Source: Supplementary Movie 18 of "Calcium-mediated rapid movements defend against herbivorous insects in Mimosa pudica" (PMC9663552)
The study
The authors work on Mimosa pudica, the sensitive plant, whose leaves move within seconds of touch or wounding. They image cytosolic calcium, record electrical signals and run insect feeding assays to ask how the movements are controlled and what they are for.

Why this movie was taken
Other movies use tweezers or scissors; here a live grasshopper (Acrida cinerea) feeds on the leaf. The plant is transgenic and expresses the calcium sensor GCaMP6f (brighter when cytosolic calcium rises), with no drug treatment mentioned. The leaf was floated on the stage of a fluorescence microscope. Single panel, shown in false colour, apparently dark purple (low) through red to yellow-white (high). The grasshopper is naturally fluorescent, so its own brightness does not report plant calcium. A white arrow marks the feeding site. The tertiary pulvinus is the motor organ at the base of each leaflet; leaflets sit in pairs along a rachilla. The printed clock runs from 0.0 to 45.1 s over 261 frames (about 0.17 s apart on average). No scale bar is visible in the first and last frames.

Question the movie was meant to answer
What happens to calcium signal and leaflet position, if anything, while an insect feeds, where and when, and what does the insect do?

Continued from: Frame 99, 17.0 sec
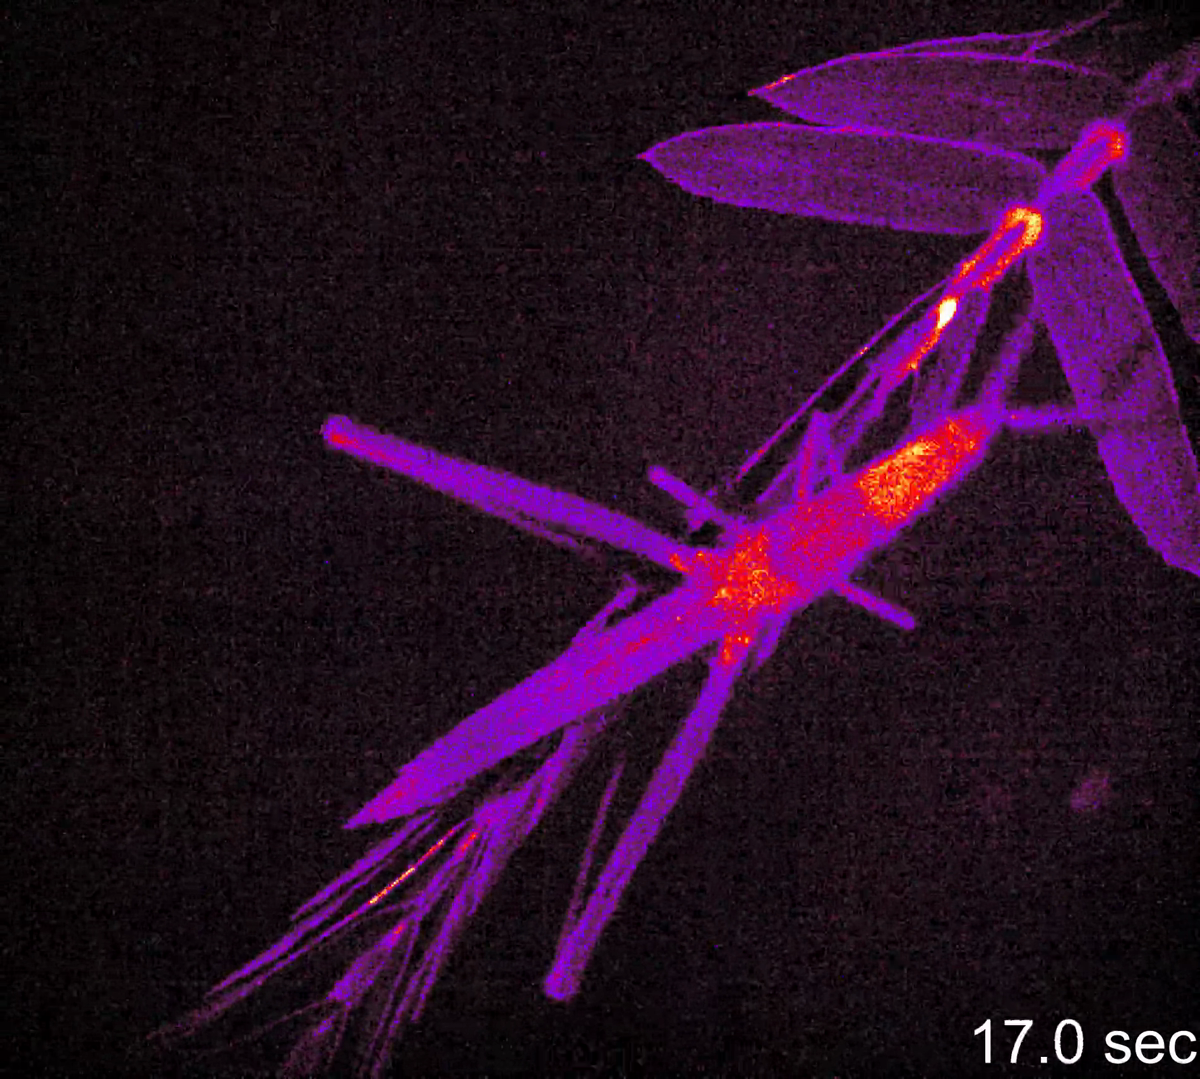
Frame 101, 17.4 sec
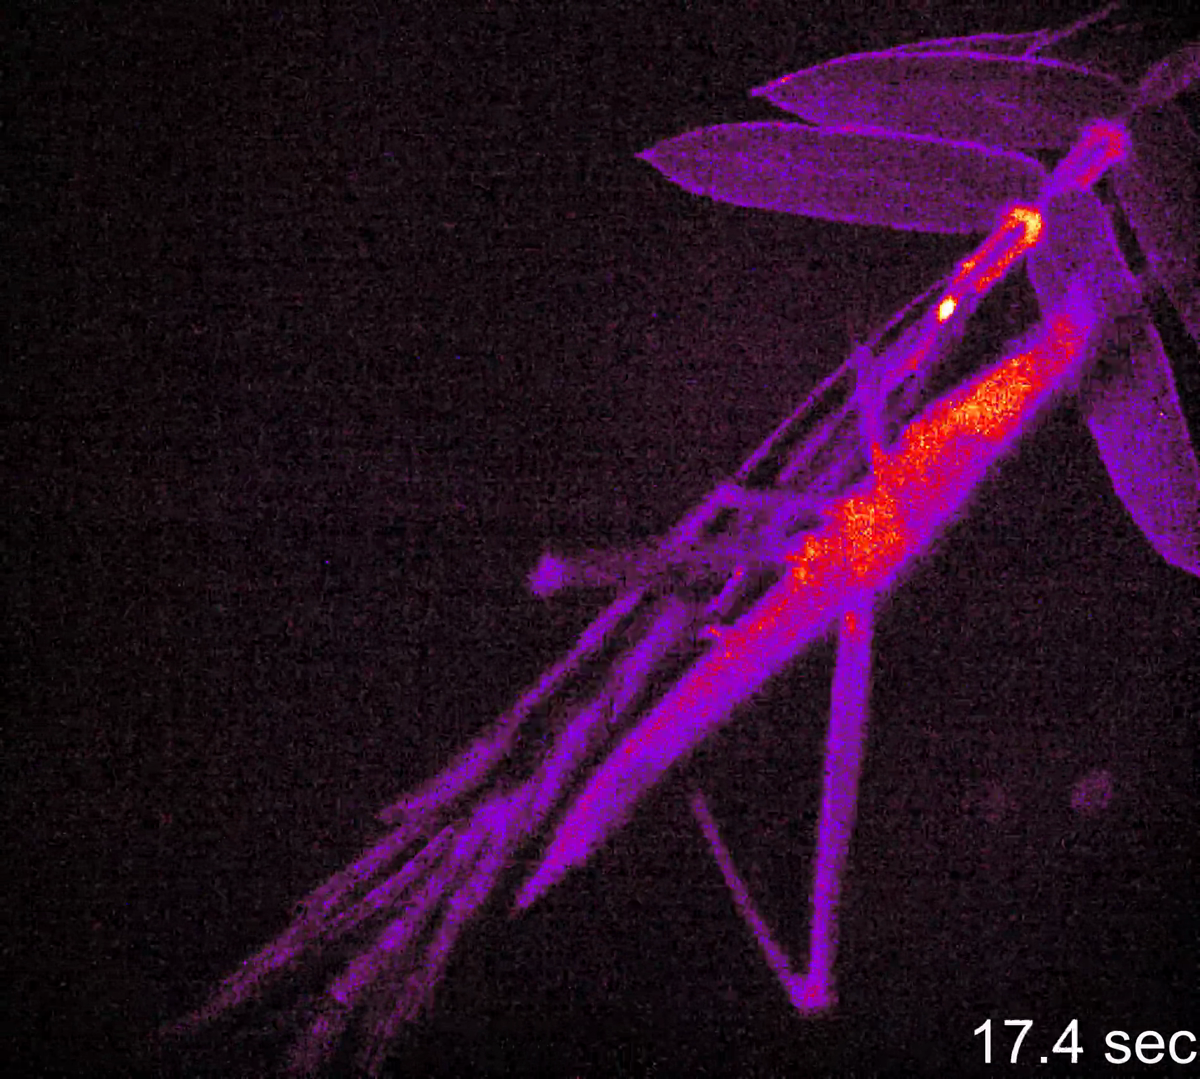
The response still appears confined to the eaten leaflet about a second after its tertiary pulvinus fired, while the grasshopper moves on toward intact tissue. GCaMP6f at that pulvinus is still intense, but over about a quarter of its peak area, while the blade stays folded. Calcium may be falling already, although the closing leaflet also turns and partly hides the motor organ. The next pair toward the rachilla base shows no added rise at its already bright bases, and the open leaflets keep their angle. The signal has therefore either stopped before the next node or is still travelling too weakly to detect there.

The insect surges forward alongside the rachilla, mostly after 17.2 s. Its hind legs shift rapidly, its abdomen swings clear of the folded leaflets, and its head reaches over the basal half of the next open leaflet. This looks more like an active step than a passive fall, probably because closure removed its food or foothold. Its touch on the new leaflet has not triggered a visible response, and renewed feeding is not evident. The folded leaflets shift as the body leaves them, probably just released from its weight.

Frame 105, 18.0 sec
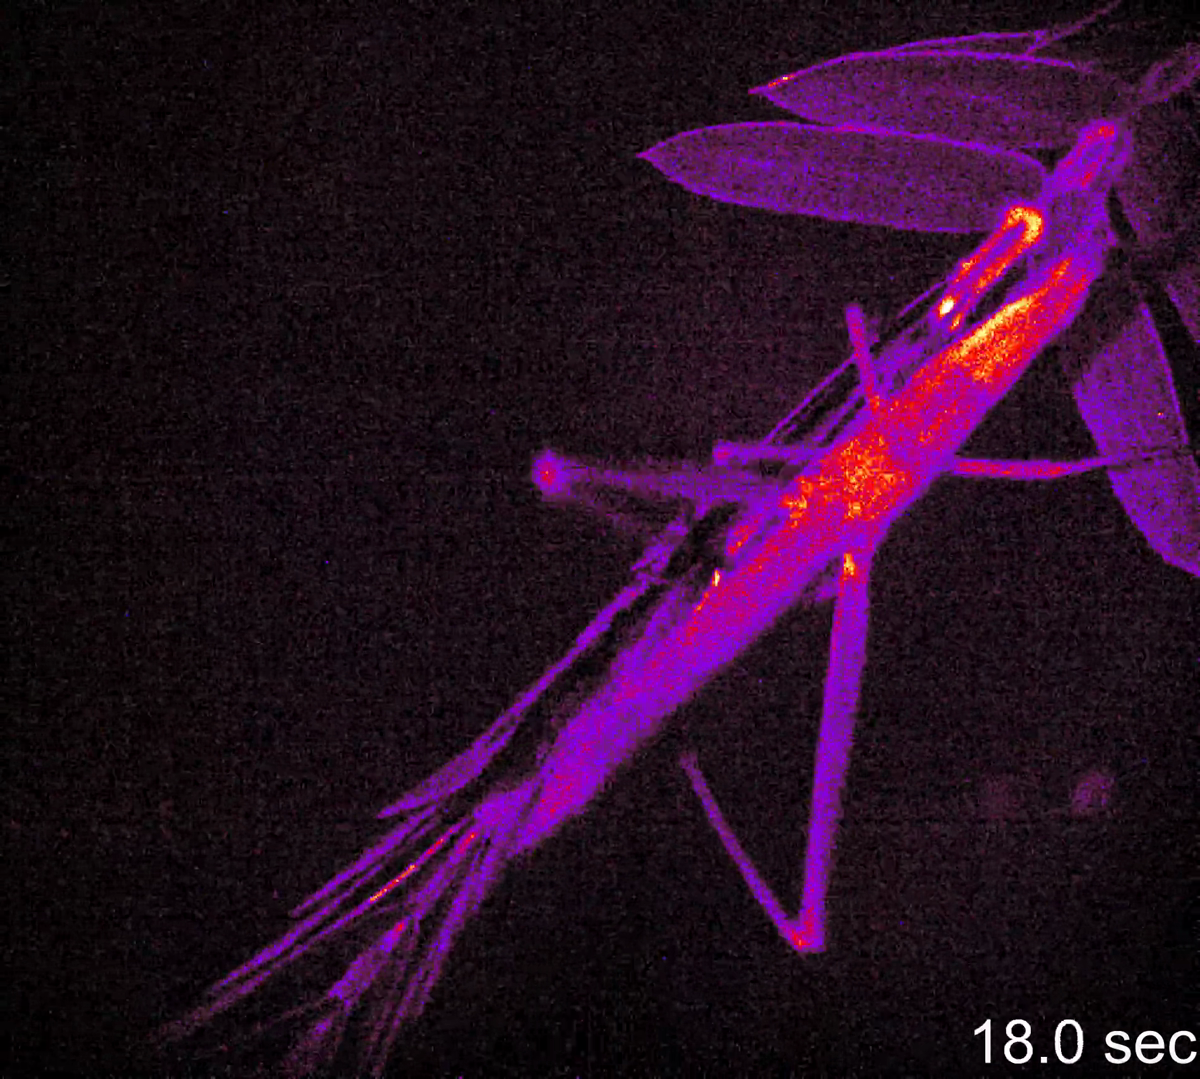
The plant's response still has not spread: about 1.7 s after firing, the eaten leaflet's tertiary pulvinus has shrunk to a small intense spot and its blade stays folded. The bases of the next pair show no rise, and the exposed parts of the open leaflets keep their posture. In another movie of this study, on what looks like the same leaf, calcium passed from node to node in about 0.4 to 0.7 s, so a wave of that kind would have reached the next node by now. This favours local containment or a long delay.

Beside the abdomen, an intense point appears toward the outer end of the folded, eaten leaflet and is bright by 18.0 s. It lies where the insect had been chewing, so it is probably the bitten margin, with high calcium in wounded cells. It emerges as the body shifts, so its onset cannot be timed.

The grasshopper slows from its surge and widens its stance. By 17.7 s it extends a leg toward the neighbouring open leaflet, resting it across the blade by 17.9 s, while its head edges closer to that leaflet's base. This looks like securing a foothold; no new bite is evident. Thin bright streaks on blades farther toward the tip only sharpen again, so focus or orientation is likelier than a new signal there.

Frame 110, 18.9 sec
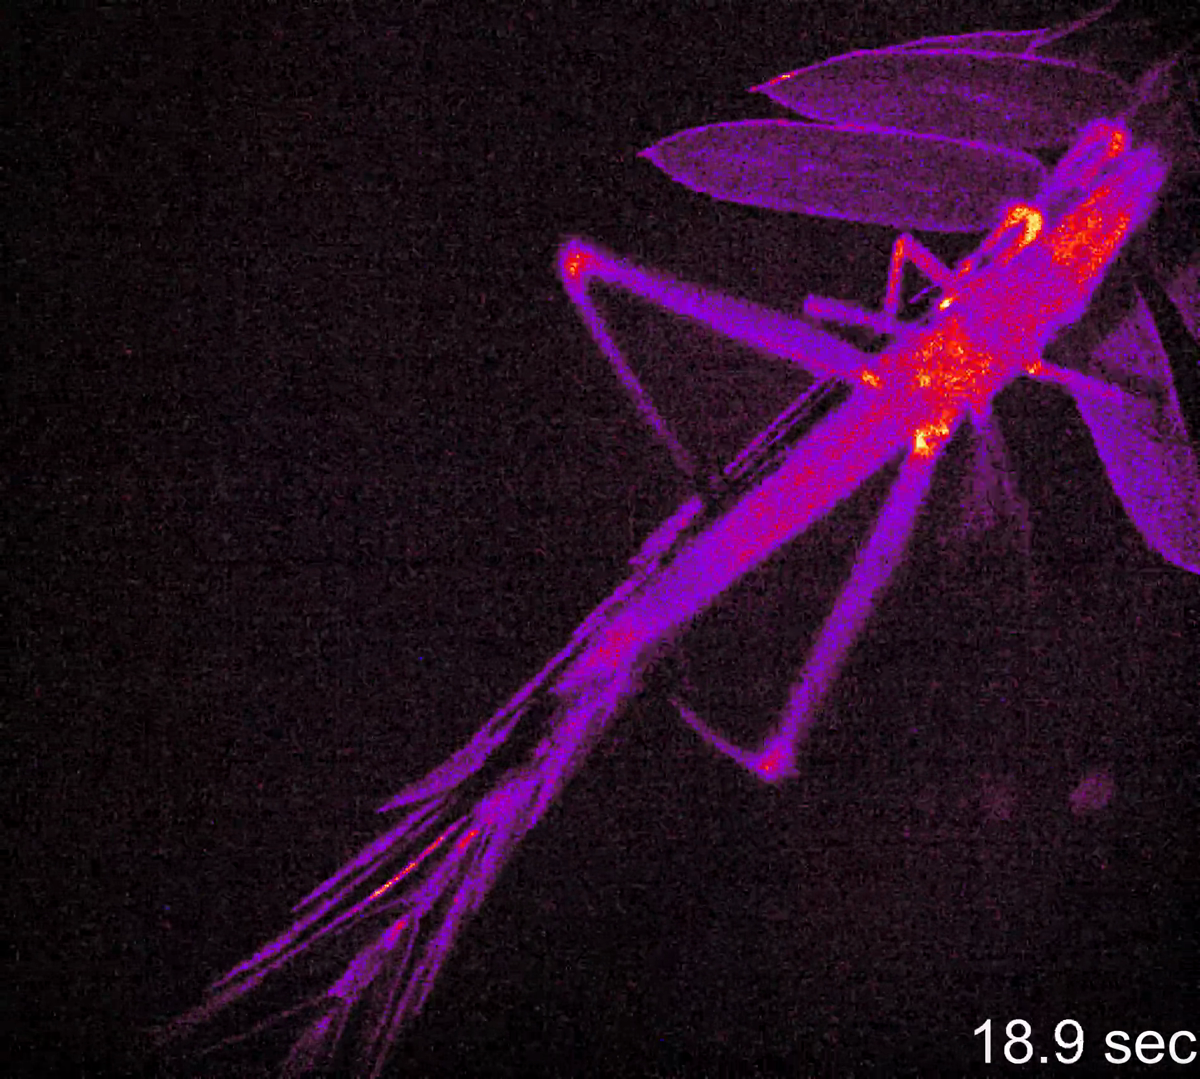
The grasshopper moves farther along the rachilla toward fresh leaflets, while the plant's clear response stays with the leaflet already eaten. The insect nearly holds still until 18.4 s, then strides: its hind legs swing forward, a middle leg lifts off the neighbouring blade, and its head passes the base of the next open leaflet. A second bout of walking after a pause supports active relocation over a fall, probably a search for a new feeding site.

GCaMP6f at the fired tertiary pulvinus remains only as a small intense spot about 2.6 s after onset, partly covered by the insect, so most of the transient has faded or is hidden. The next node toward the base still shows just its resting glow, and its leaflets have not turned. Legs and body crossing these leaflets still provoke no visible closure. The presumed bitten margin, intense until 18.6 s, disappears as the abdomen slides over it, which is cover and not recovery. The streaks on the folded blades toward the tip keep their place and strength, again arguing against a fresh transient there.

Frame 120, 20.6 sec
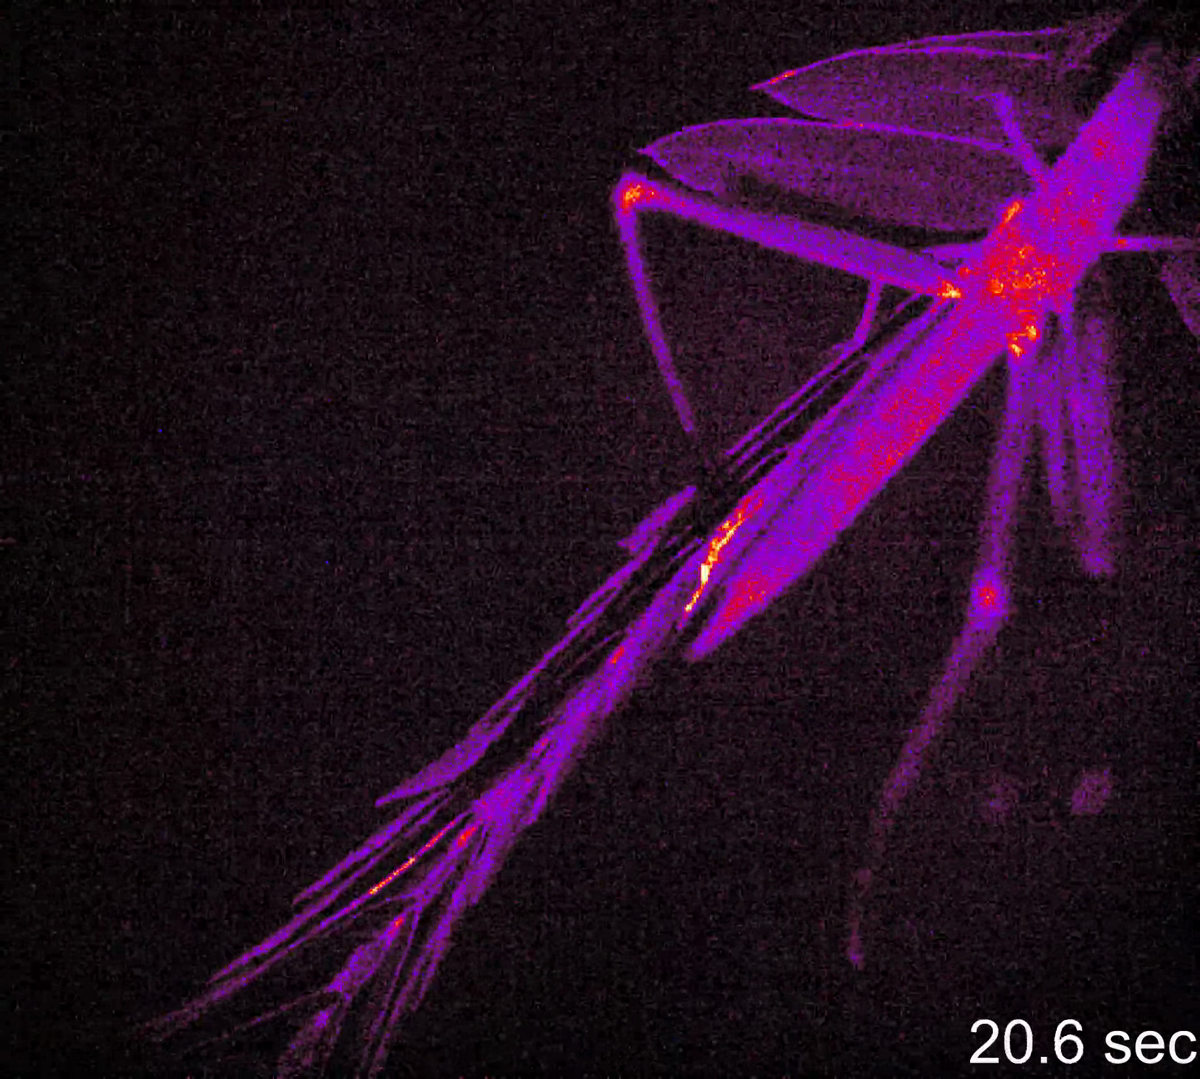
The response has now reached a second leaflet: the eaten leaflet's neighbour on the same side of the rachilla, one node nearer the base. GCaMP6f at its tertiary pulvinus jumps abruptly between 20.1 and 20.3 s, four seconds after the first firing and as strongly. The blade begins to swing toward the rachilla tip within about 0.2 s and is nearly edge-on by 20.6 s. Calcium again leads movement, as at the eaten leaflet. The opposite pulvinus of this pair shows no comparable jump and its leaflet stays spread, so only one side has responded.

Four seconds is long for a single node; another movie of this study, on what looks like the same leaf, shows about 0.4 to 0.7 s per node. The signal may have been delayed here, or the insect may have supplied a fresh stimulus, because its legs and body lie across this leaflet and it strides at that moment.

As the abdomen shifts from about 19.7 s, the presumed bitten margin of the folded, eaten leaflet is exposed again, now as an irregular bright edge. The grasshopper continues toward the rachilla base without evident feeding.

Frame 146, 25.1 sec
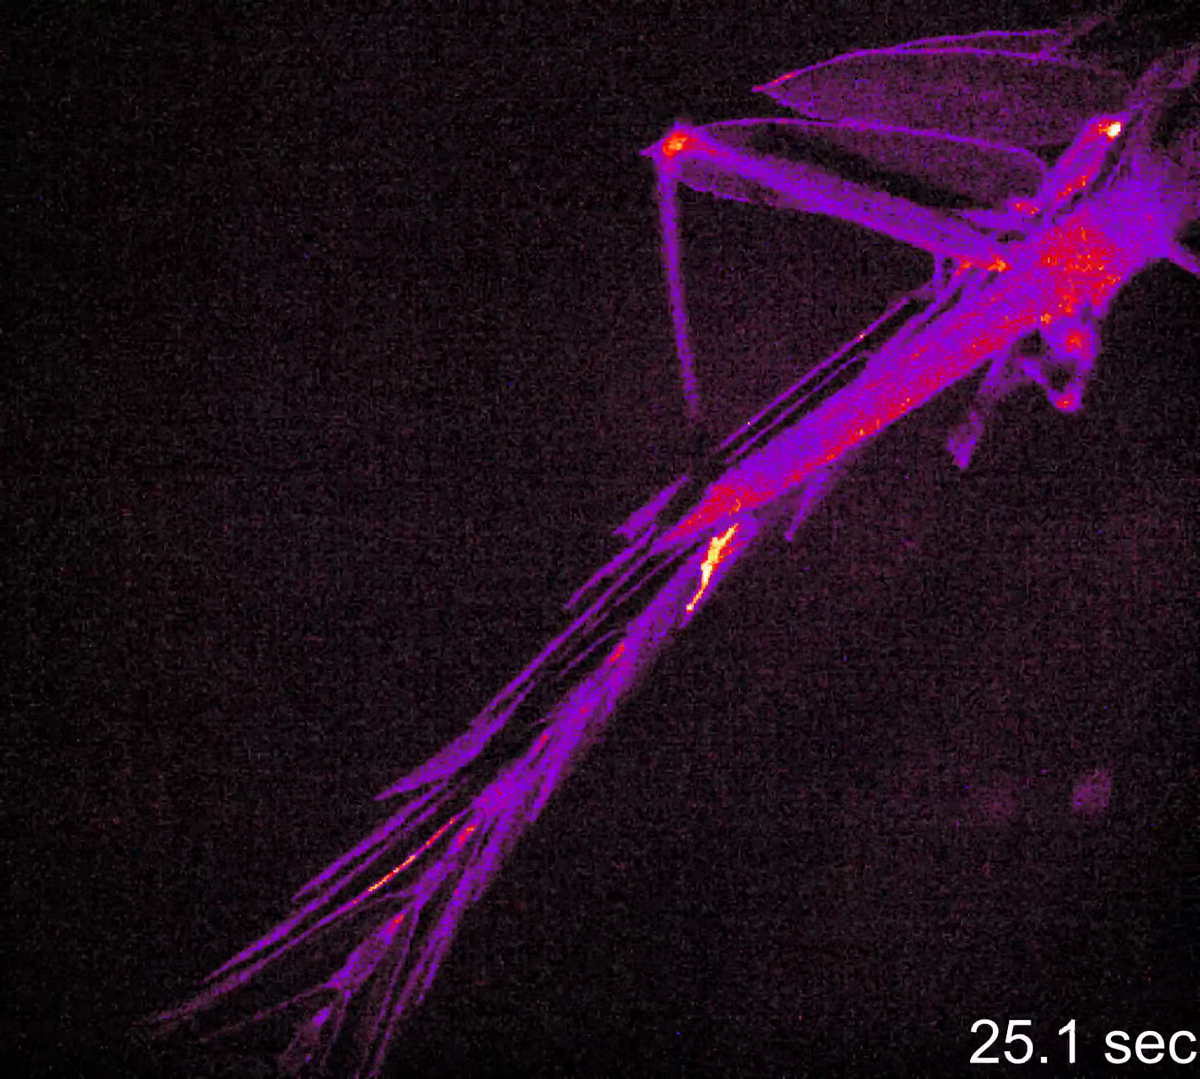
The response is advancing along the feeding side of the rachilla. As the insect leans aside at 22.7 s, GCaMP6f is intense at the second node and also at the third, which was at rest when last seen near 20.3 s; the first fired node keeps a small bright spot. The third node's feeding-side leaflet swings toward the rachilla tip from about 22.9 s and is edge-on by about 23.4 s. Cover hides the third node's onset, but it fired at most 2.4 s after the second.

The second leaflet stops part-way, resting against the insect's hind leg from about 21.3 to 22.5 s. When the leg moves, it swings on and nearly reaches the folded row by 25.1 s. The leg probably held back a leaflet whose pulvinus had already lost turgor. The leaflets opposite remain spread although their partners have closed, so the two pulvini of a pair need not fire together. A signal running on one side of the rachilla could explain this, as could the insect's own contact with that side.

The presumed bitten margin stays bright and fixed to the leaf as the abdomen moves, confirming it is plant signal. The grasshopper climbs on without evident feeding.

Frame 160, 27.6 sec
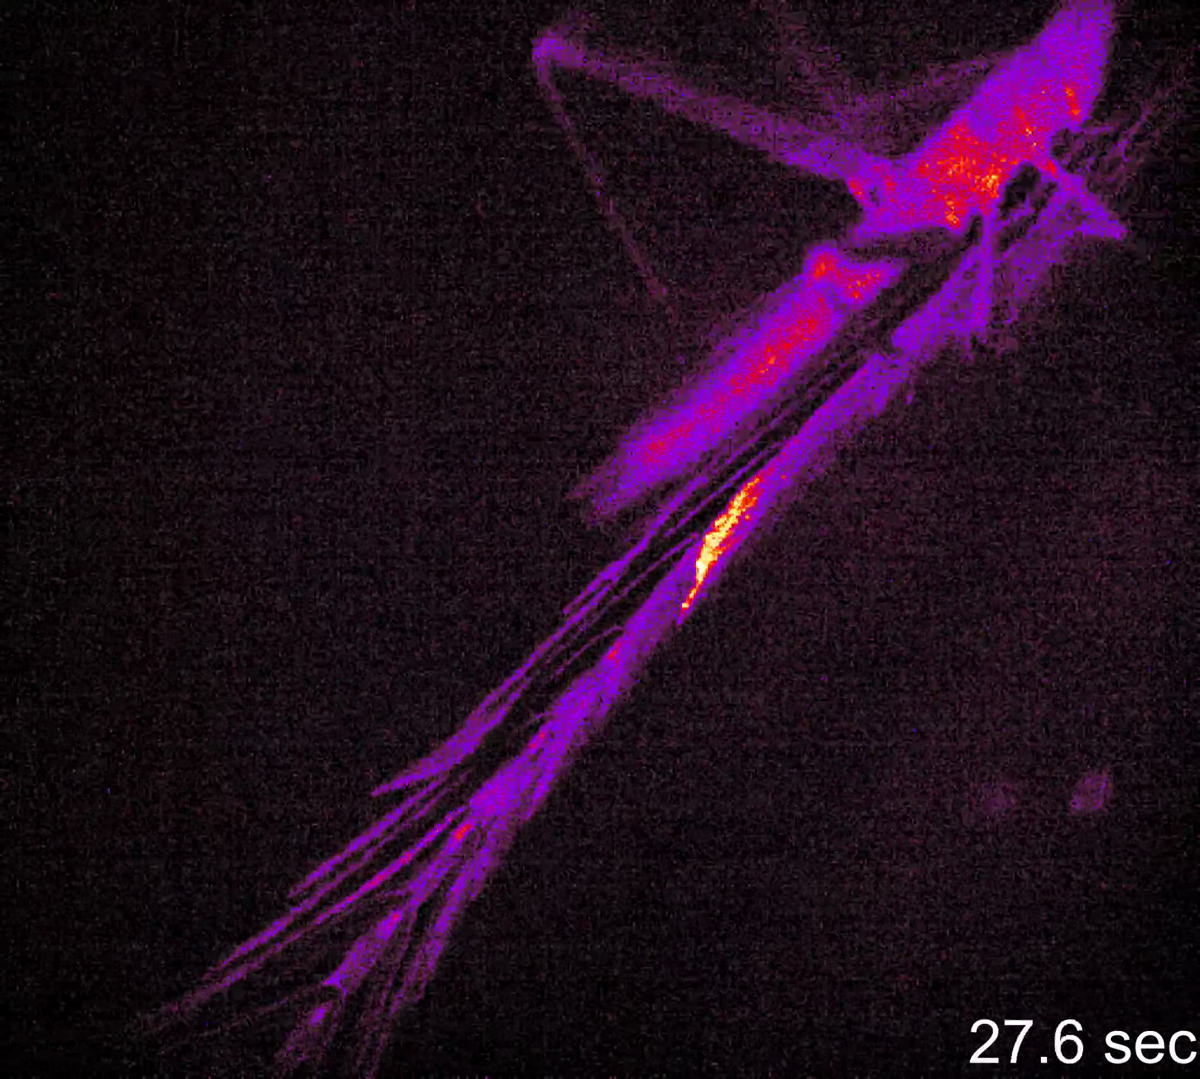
The opposite side of the rachilla now starts to close, several seconds behind the feeding side. The second node's opposite leaflet, beneath the hind leg, holds its posture until about 26.4 s, then swings toward the rachilla tip and is edge-on by about 27.2 s. Its partner across the rachilla closed some six seconds earlier. The leg stays nearly still as the blade slips past, which favours pulvinar closure over a push. On the feeding side, a leaflet from beyond the third node swings inward over the same second, so closure is also still advancing toward the base.

At the third node a second intense spot is visible by 27.2 s, on the side of the leaflet that is still spread. That leaflet starts to swing by about 27.4 s, the order expected if its own pulvinus has fired, though the insect's head partly hides the node and blurs the onset. The pulvinus of the second node's opposite leaflet is hidden.

The grasshopper then abruptly lifts and shifts away from the rachilla by 27.6 s, probably because its footing moved. The newly exposed stretch of rachilla shows no intense pulvinar signal: calcium may have declined there, or folded blades may cover it. GCaMP6f stays high at the presumed bitten margin.

